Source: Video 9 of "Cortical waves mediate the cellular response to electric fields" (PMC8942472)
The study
The authors make giant Dictyostelium discoideum cells by electrofusion, so that cortical waves of signalling and actin activity can be followed separately from movement of the whole cell. They place the cells on flat or nanoridged surfaces and apply constant electric fields.

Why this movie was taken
It follows one giant cell on parallel nanoridges (1.6 µm spacing, running along x, parallel to the field) without a field, in a 20 V/cm field, and after field reversal. The cells are aca-null (no cAMP signal relay) and express LimE-RFP, which reports F-actin; it is shown in grey. Confocal imaging is at the basal surface; smaller single cells may also be in view. Frames are 10 s apart; the printed clock (min:s) runs from 00:10 to 63:20. Scale bar 10 µm. The caption puts the cathode first at left, then at right, with field onset at 0 min and reversal at 30 min; however, the frame at 00:10 is labelled "no EFs", so the printed clock does not start at field onset. Follow the on-screen field labels.

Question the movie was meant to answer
Does an electric field, or its reversal, affect basal F-actin activity in a giant cell on ridges, and if so where and when?

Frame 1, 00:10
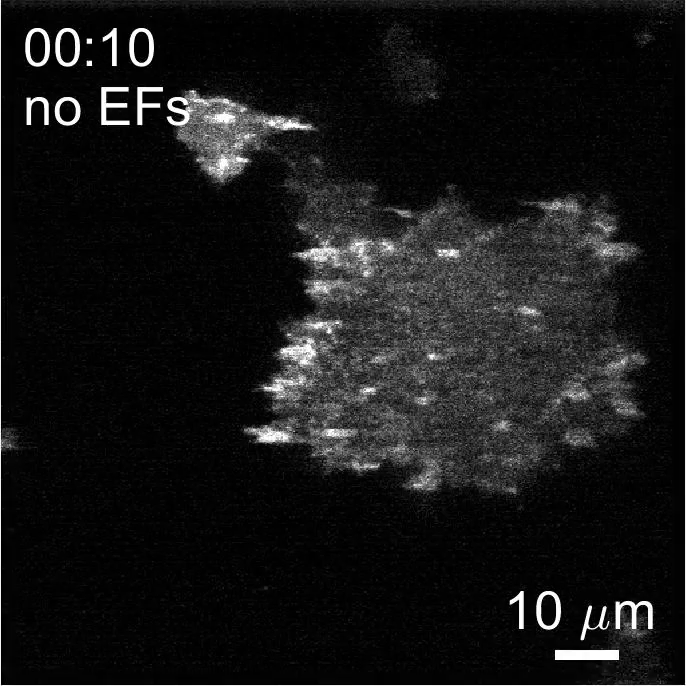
This giant Dictyostelium cell, formed by fusing many cells, is assembling actin with no field applied, mostly at the two ends that face along the ridges. LimE-RFP binds F-actin, so its bright patches mark where filaments are dense at the basal cortex, over a dimmer background that is probably mostly unbound cytosolic probe. In Dictyostelium generally, Ras/PI3K signalling and actin polymerization form an excitable network that fires in local bursts and waves; ridges are known to favour actin assembly and guide it along their length. Because the cells lack ACA, they cannot relay cAMP, which removes one competing directional cue.

The cell spreads over about 60 by 50 µm, large enough for events at opposite ends to be told apart. Its F-actin forms short streaks drawn out along the ridge axis, as expected if the topography guides assembly. Streaks crowd the ragged left margin, some in pointed protrusions, while the right margin has fewer, weaker patches and the interior only scattered spots. The smaller neighbouring cell also has bright patches.

The left bias therefore exists before any field, and one frame cannot show whether it persists. The test is whether the field, with its cathode first at left, redistributes this activity, and whether reversal shifts it again.

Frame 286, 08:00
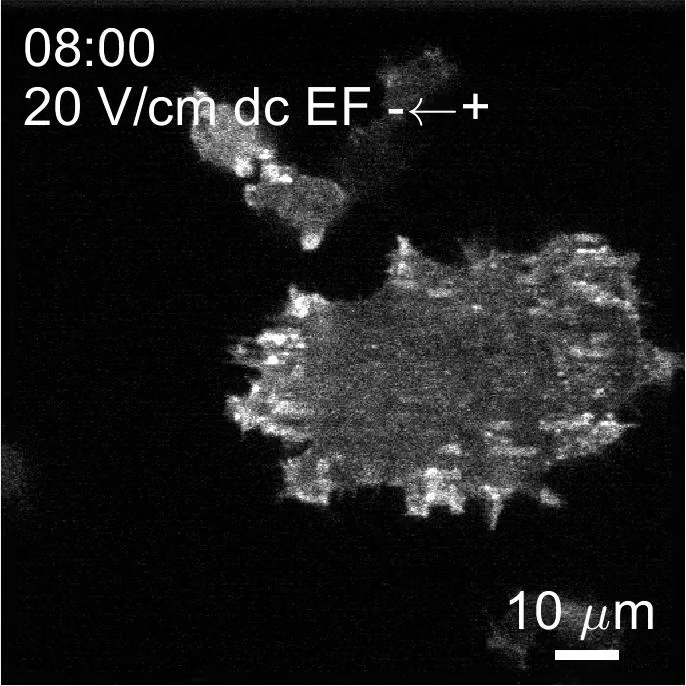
With no field, the giant cell's actin network fires in many places: over the first five minutes, ridge-aligned F-actin streaks appear and vanish at both ends and through the interior. The left bias noted earlier is therefore only partial and fluctuates. The field label, cathode at left, appears at 05:00. The whole base changes more between 05:00 and 05:10 than in any other 10 s step, so a pause or refocus there is likely and the immediate response cannot be timed. At 05:30 streaks still cross the interior; by 06:10 to 06:50 most of it has cleared, and at 08:00 the cathode half and centre remain largely clear.

F-actin is now concentrated in broader patches at the margins. The cathode-facing edge advances about 5–6 µm between 06:50 and 08:00, but the lower edge and anode end remain at least as active, so polarity is incomplete. Possibly the field changes where the excitable network can reach threshold, with fronts competing for shared components; spontaneous fluctuation remains possible.

The upper-left margin has also retracted, leaving a smooth, F-actin-poor concave edge beside a smaller cell, either a neighbour that had been touching it or a detached piece. The seam between them opens by 04:50, so this separation starts before the field.

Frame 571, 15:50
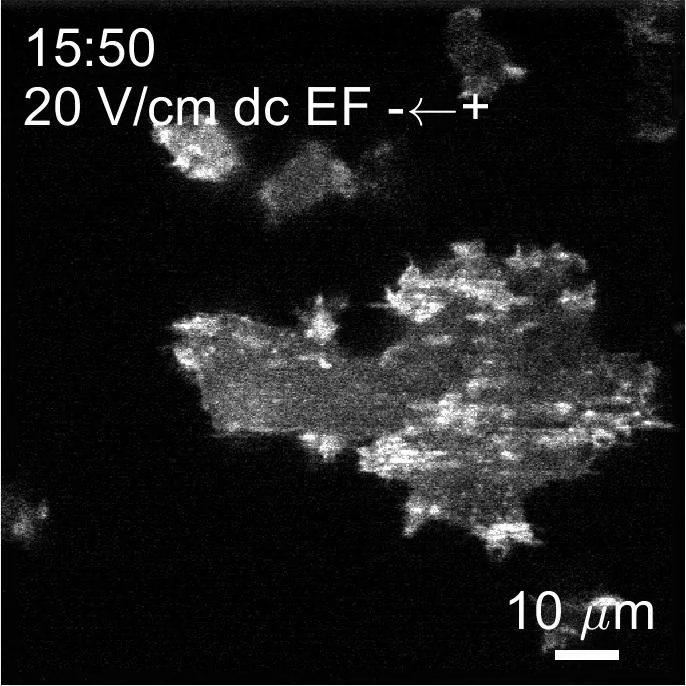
The giant cell extends toward the cathode without shutting down actin assembly at its anode end, so it stretches and pinches instead of moving as one unit. The interior clearing noted at 08:00 proved transient: by 09:20 F-actin streaks again cross the centre and anode half.

By 12:00 streaks line the cathode-facing edge, which has gained about 9 µm by 13:20 and then stalls; by 15:50 this lobe has lost most of its F-actin except near its upper tip. The anode tip barely shifts. Between them, smooth F-actin-poor margins draw inward, narrowing the middle from roughly 30 to 12 µm, probably by myosin-driven contraction or tension where protrusion has ceased.

Relative to its local background, the anode half actually carries more F-actin streaks than the cathode half through most of this interval, covering about 25–35% of its base against 20–25%. At 14:30–15:50 the large rear lobe has dense patches on its cathode-facing shoulders, perhaps because separate parts of the excitable network read the field locally. Protrusion therefore favours the cathode before overall F-actin activity does.

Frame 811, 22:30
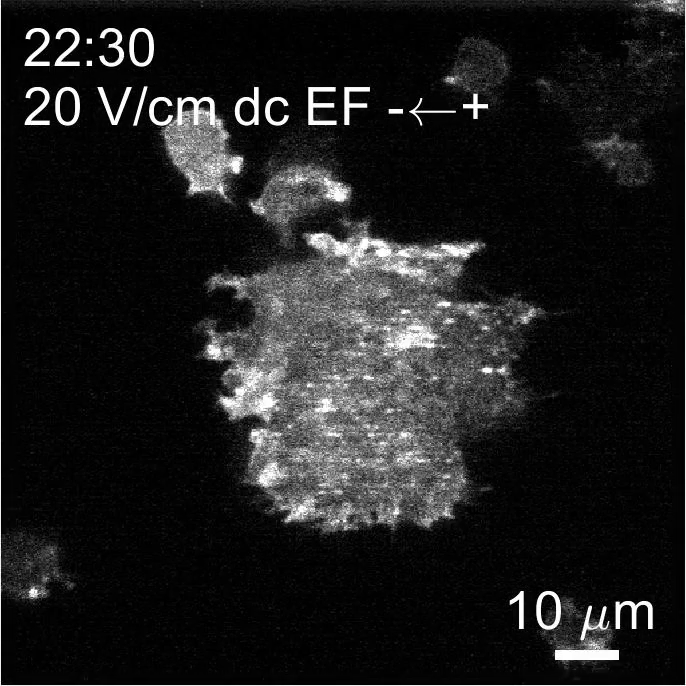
The giant cell's anode end now lets go and follows, turning the earlier stretch into net movement toward the cathode. The pinch reverses: at 17:00 a broad band of F-actin lines the rear lobe's cathode-facing flank, and by 19:10 the gaps beside the narrow middle have largely filled. Bold streaks still cross the centre and rear at 18:10. By 19:10 they have faded to small spots, while F-actin concentrates at the margins, including ring-like structures near the cathode side, possibly macropinocytic cups.

After 18:10 the anode end retracts about 20 µm in just over four minutes, leaving thin trailing threads, probably retraction fibres. The cathode edge does not gain ground, so rear withdrawal, presumably myosin-driven, shortens the cell from about 78 to 52 µm.

At 21:30 F-actin lines a concave notch in the cathode margin, and by 22:30 ragged protrusions occupy that side. The upper and lower margins also stay active, so polarity is stronger but still broad, and the field probably lowers rear activity more than it sharpens one front.

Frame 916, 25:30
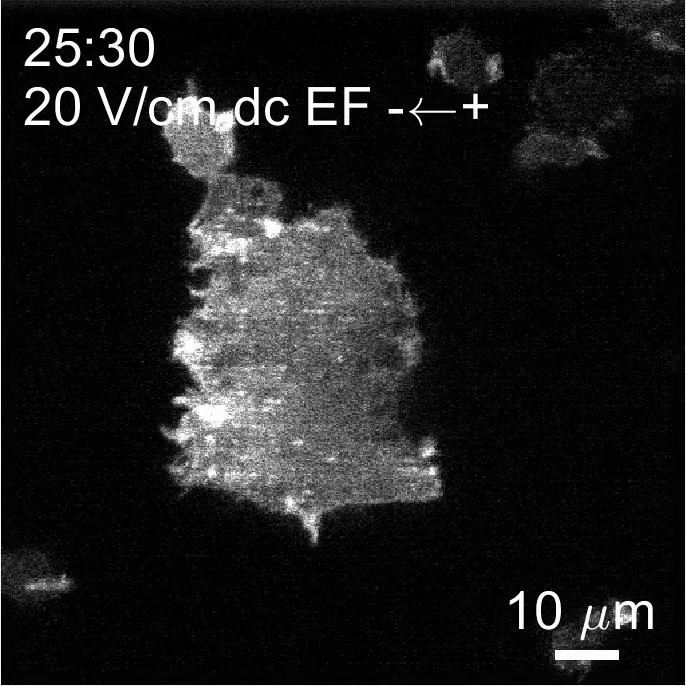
The giant cell now polarizes along its whole breadth, with a protruding cathode side and a retracting, quieter anode side. Ridge-aligned F-actin streaks still fire across the interior at 23:10 and 23:30, then fade by 24:30. F-actin is left mainly in patches and short protrusions along the cathode edge, so the front does sharpen, contrary to my earlier guess that the field mostly lowered rear activity.

The lower part of that edge advances about 13 µm, the middle less. Meanwhile the anode bulge withdraws nearly 20 µm, fairly steadily, and the lower margin loses its F-actin fringe and becomes smooth. This fits front activity outcompeting the rest of the excitable network, with contraction probably pulling in the rear. The interior cleared and refired before, so this state may not last, and small patches persist along the anode margin and at its lower corner.

The neighbouring small cell now abuts the upper cathode side; the frames cannot show whether they have fused.

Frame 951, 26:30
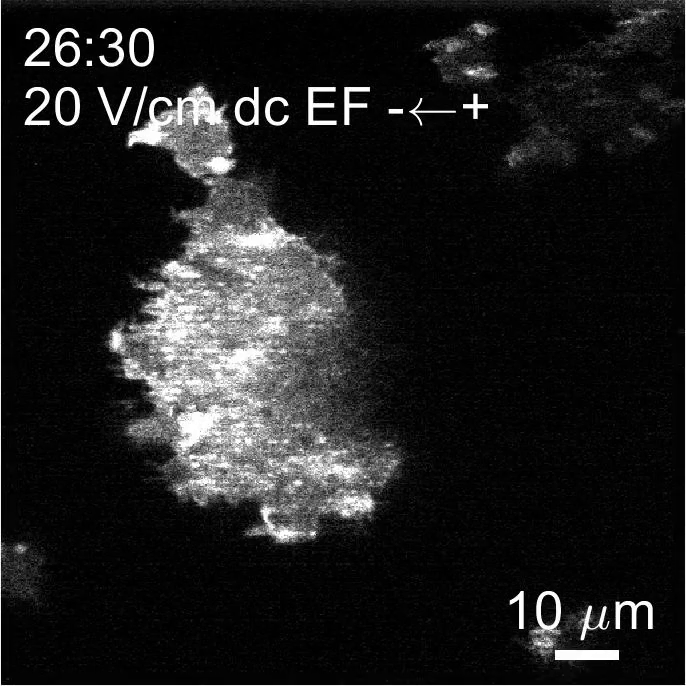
The giant cell moves toward the cathode from both ends, and its actin network appears to refire in a burst biased that way. Until 25:50 the interior stays mostly quiet. At 26:00, within one 10 s step, ridge-aligned F-actin streaks fill much of the cathode half, and by 26:30 bright streaks reach the centre. So abrupt an onset could mean many sites reaching threshold together. However, the middle anode side blurs and other cells dim in the same frame, so a focus shift probably contributes and the onset cannot be timed from it.

The movement is clearer. The middle of the cathode edge advances about 10 µm in the minute, while its lower part hardly moves, and the upper anode margin withdraws about 9–10 µm. The middle anode side may be lifting off the imaged surface, but the same focus shift would also make it dim and blurred.

Polarity remains incomplete: the lower anode lobe also lights up with streaks as its tip retracts, and the previously smooth lower margin regains F-actin-rich protrusions. The small cell above also extends a bright protrusion toward the cathode.

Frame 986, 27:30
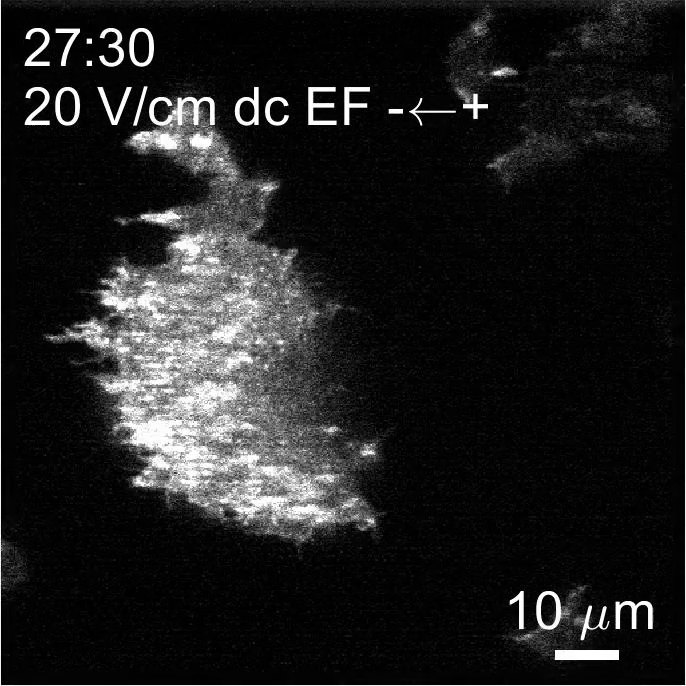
The giant cell's cathode-biased burst does not fade this time but lasts the whole minute, and now drives protrusion along most of that side. Ridge-aligned F-actin streaks keep filling the cathode half and lower margin, while individual streaks reshuffle between frames, so activity probably persists by local sites firing in turn.

The lower cathode edge, nearly still before, gains about 7 µm as bright streaks overrun its dim lobe. Higher up, a narrow F-actin-rich protrusion reaches about 10 µm further along the ridges, and another of similar length grows from the neck beside the small cell.

The anode side stays quiet: its upper margin withdraws several µm, leaving fine threads that are probably retraction fibres, and the dim, blurred zone spreads into the lower anode lobe, consistent with further detachment. Polarity is still incomplete, because the lower anode corner keeps firing. The small cell stretches into an arc that now looks continuous with the neck, but whether they have fused remains unclear.

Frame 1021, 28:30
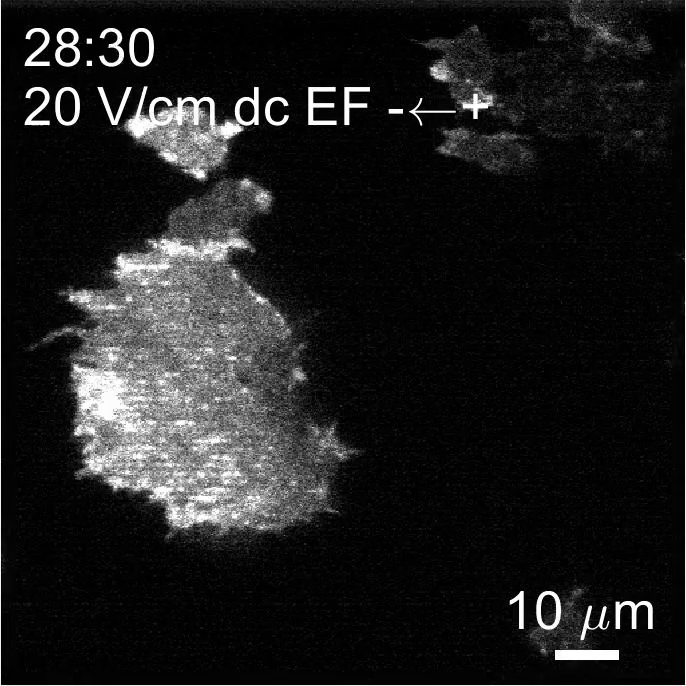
The giant cell's broad F-actin activity appears to wind down, and assembly gathers at the cathode margin while the whole cell keeps moving that way. Between 27:30 and 28:10 the large interior patches break up into small, dim ridge-aligned streaks and spots, as a dense patch builds at the middle of the cathode edge. Over the same 40 s the blurred anode zone clears to leave a well-defined margin, the reverse of what happened at 26:00. A return of focus therefore probably accounts for part of both changes, and neither the end of the burst nor a reattachment can be read from them alone.

The cathode edge and the part below it advance about 4–8 µm, so protrusion continues whatever the interior does. This is again consistent with the front outcompeting the rest of the excitable network.

The lower anode corner withdraws about 4–7 µm, with small tufts still active there. From 28:10 a thin F-actin line edges the smooth upper anode margin, probably contractile cortex, although myosin is not imaged.

The arc beside the neck separates by 28:10, so its apparent continuity was at most temporary. The dim neck piece still abuts the giant cell along an F-actin-rich border, so it may be a separate cell.

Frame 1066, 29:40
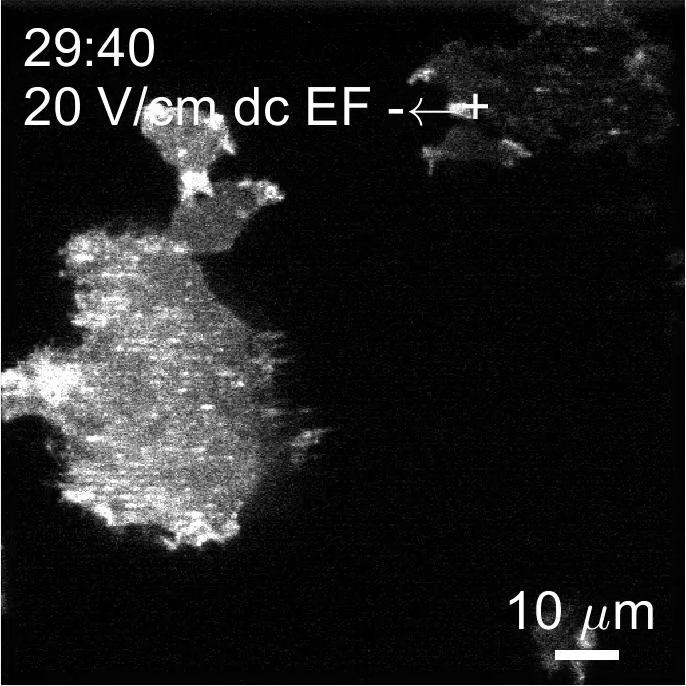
The giant cell's front activity condenses into one dominant lobe that drives toward the cathode while the anode side pulls in behind it. The dense F-actin patch at the middle of the cathode edge broadens until 29:00, then narrows into a lobe with concave flanks. Its tip gains at least 11 µm, fairly steadily, and by 29:40 leaves the field of view. The patch persists as it advances, so assembly there is probably sustained by positive feedback and repeated firing, with ridges helping to channel it.

The interior keeps only small, flickering streaks, but the lobe is not the sole front: the upper cathode shoulder broadens forward with ridge-aligned streaks, and the lower margin stays active.

The lower anode margin withdraws roughly 15 µm, leaving a dim blurred zone and an isolated F-actin tuft, probably weakly attached membrane or a retraction remnant. The thin F-actin line along the upper anode margin fades.

The neck piece loses its F-actin-rich border and most of its contact with the giant cell, strengthening the case that it is separate; a bright F-actin bridge now joins it to the cell above.

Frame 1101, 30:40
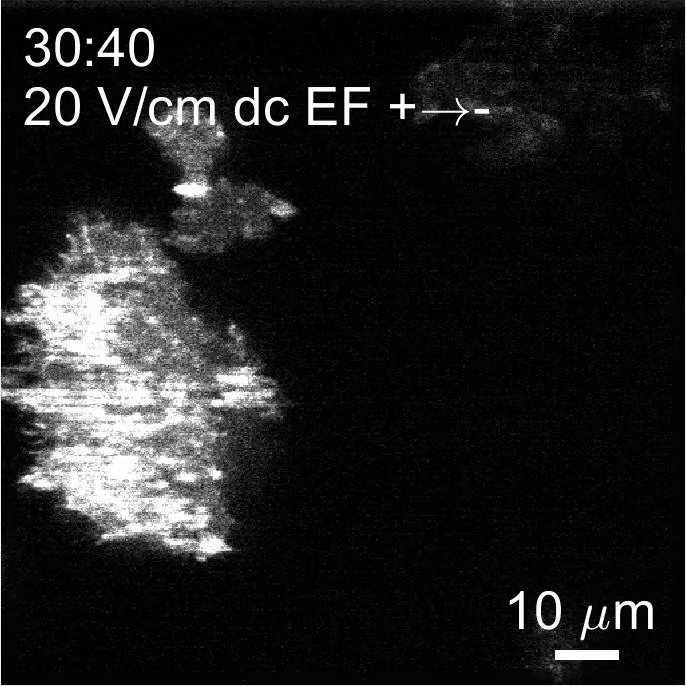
Field reversal has not yet turned the giant cell around: in the 40 s after it, F-actin is dense mostly on the old front, now facing the anode. As the label flips at 30:00, the dominant lobe is dimming. The flanks beside that lobe fill in, advancing roughly 6–9 µm toward the former cathode between 29:40 and 30:40, a movement already under way before the flip. The front probably keeps a memory of its polarity.

At 30:10 ridge-aligned F-actin streaks suddenly cover most of the basal surface. In that same 10 s step, cells elsewhere lose brightness and sharpness, those at the far upper edge dimming by about a third, so a change of focus or surface tilt probably explains much of the jump. Streaks keep reshuffling afterwards, so real activity is present, but a burst triggered by reversal cannot be inferred from this onset.

The first hint of a response to the new direction is an F-actin tuft that strengthens midway along the new cathode side from 30:10 to 30:40, though its tip barely advances. The margins around it keep withdrawing or blurring, and the interior behind the upper margin stays relatively quiet. The tuft may be a seed for a new front, but this side already carried small active patches before reversal.

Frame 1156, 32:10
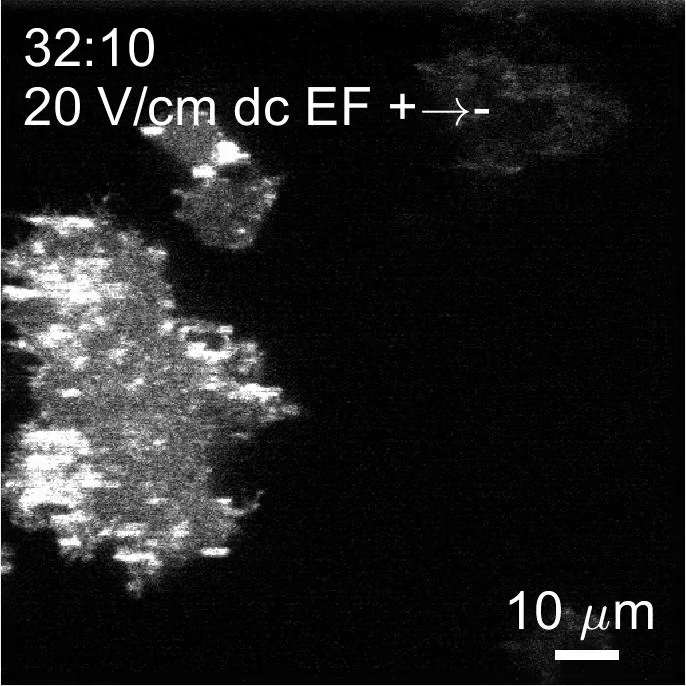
The giant cell's reversal burst burns out, leaving F-actin at two opposing sets of fronts, so the cell is being remodelled at both ends rather than turning as a unit. Ridge-aligned streaks still cover most of the base at 31:10, thin from 31:30, and have largely left the interior by 32:10, probably because most sites become refractory or lose out to the margins.

The old front now breaks up. Its middle dims and withdraws at least 5 µm from the edge of view, while the flanks stay bright and advance several µm toward the new anode, so old polarity persists locally.

The tuft on the new cathode side now looks more like a growing front. From 31:10 F-actin patches spread from it along the neighbouring margin, filling a broad, ragged lobe, though its tip gains only about 3 µm. The lower corner also extends a thin protrusion. The margin between them stays quiet, so the response is patchy.

The neck piece draws clear of the giant cell, confirming they are separate.

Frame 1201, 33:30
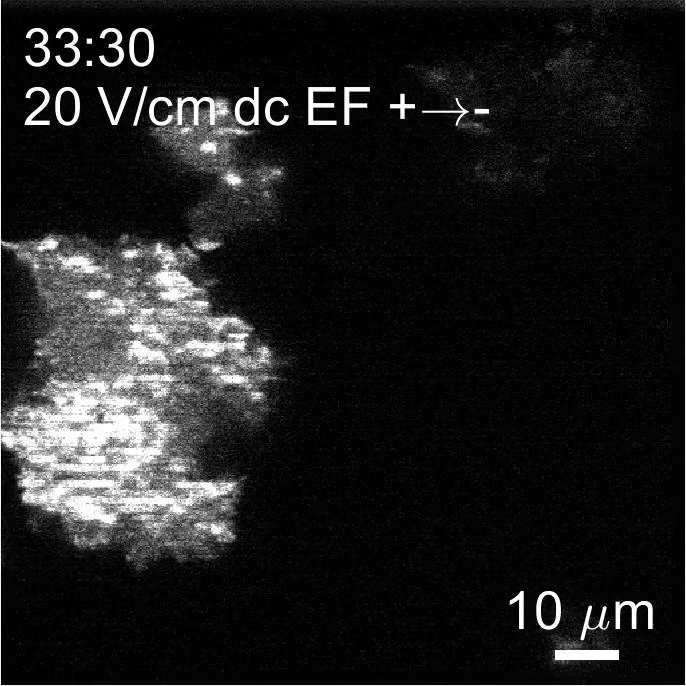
The giant cell reverses first in its upper half: the old front there goes quiet while a new one broadens on the side now facing the cathode. From 32:20 the upper F-actin patches facing the anode fade and that margin draws back about 4–5 µm, ending concave and smooth. On the opposite side, the tuft's activity spreads up the margin as ridge-aligned streaks, and by 33:30 this shoulder has gained roughly 5 µm. The lobe's tip does not advance, so the new front grows by recruiting neighbouring cortex.

The lower half behaves differently. Its old front keeps firing at the anode edge, while from 32:50 F-actin activity spreads inward and along the base to fill the lower cathode corner. This looks like a wave in which sites trigger their neighbours, and probably shows old polarity outlasting the field there. Its sharp intensification by 33:30 may partly reflect focus, since neighbouring cells dim.

The cathode-side notch between stays quiet and blurred, so reversal remains regional.

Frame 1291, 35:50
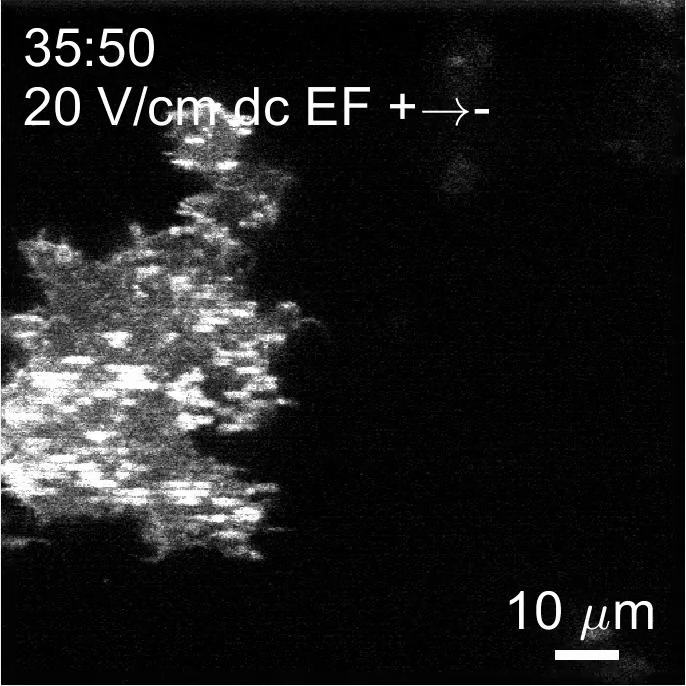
The giant cell keeps building its cathode-facing front, but the old front in its lower half refires instead of giving way. The dense F-actin there spreads to the edge of the notch by 34:20 while its lower centre dims behind, consistent with a wave leaving refractory cortex. From 34:40 the remaining anode-side patch expands inward, filling most of the lower anode half by 35:30, and that edge creeps several µm toward the anode. By 35:50 it has broken into patchy streaks. Loss of focus is a poor explanation, because the small cells above brighten.

On the cathode side, the upper shoulder, lobe and lower corner each gain roughly 4–6 µm with F-actin streaks throughout. The lobe also widens toward the notch, whose blurred membrane has cleared. The upper anode interior stays quiet and its corner withdraws about 3 µm, although small protrusions reappear below it.

Five minutes after reversal, the field has probably biased where the network fires without yet extinguishing the old front. The advancing shoulder again touches the neck piece.

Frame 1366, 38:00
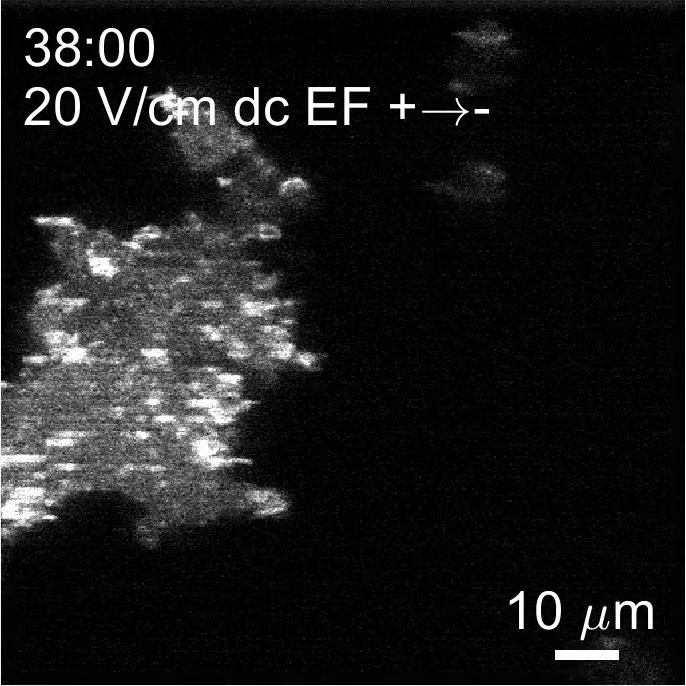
The giant cell's old front now loses most of its F-actin, tipping the balance toward the cathode. The lower-half streaks thin by 36:20, and by 36:40 mostly small spots remain inside, probably as the burst leaves refractory cortex. The anode margin above that region withdraws about 3–4 µm, and a smooth, F-actin-poor bay deepens in the lower margin. Yet patches flare along the anode side, strongest at the upper corner around 37:00, and the lower anode corner fires throughout, so the old front is weakened, not extinguished.

The new front reorganizes as it grows. The upper shoulder fills with ridge-aligned streaks and gains about 5 µm, while the lobe's lower part dims and pulls back a similar distance. From 37:00 streaks gather along the formerly quiet notch, which advances about 6 µm, so the cathode margin becomes more continuous. The lower corner loses its streaks except at its tip. Probably the field favours this whole side, while local excitation and refractoriness decide which stretch protrudes.

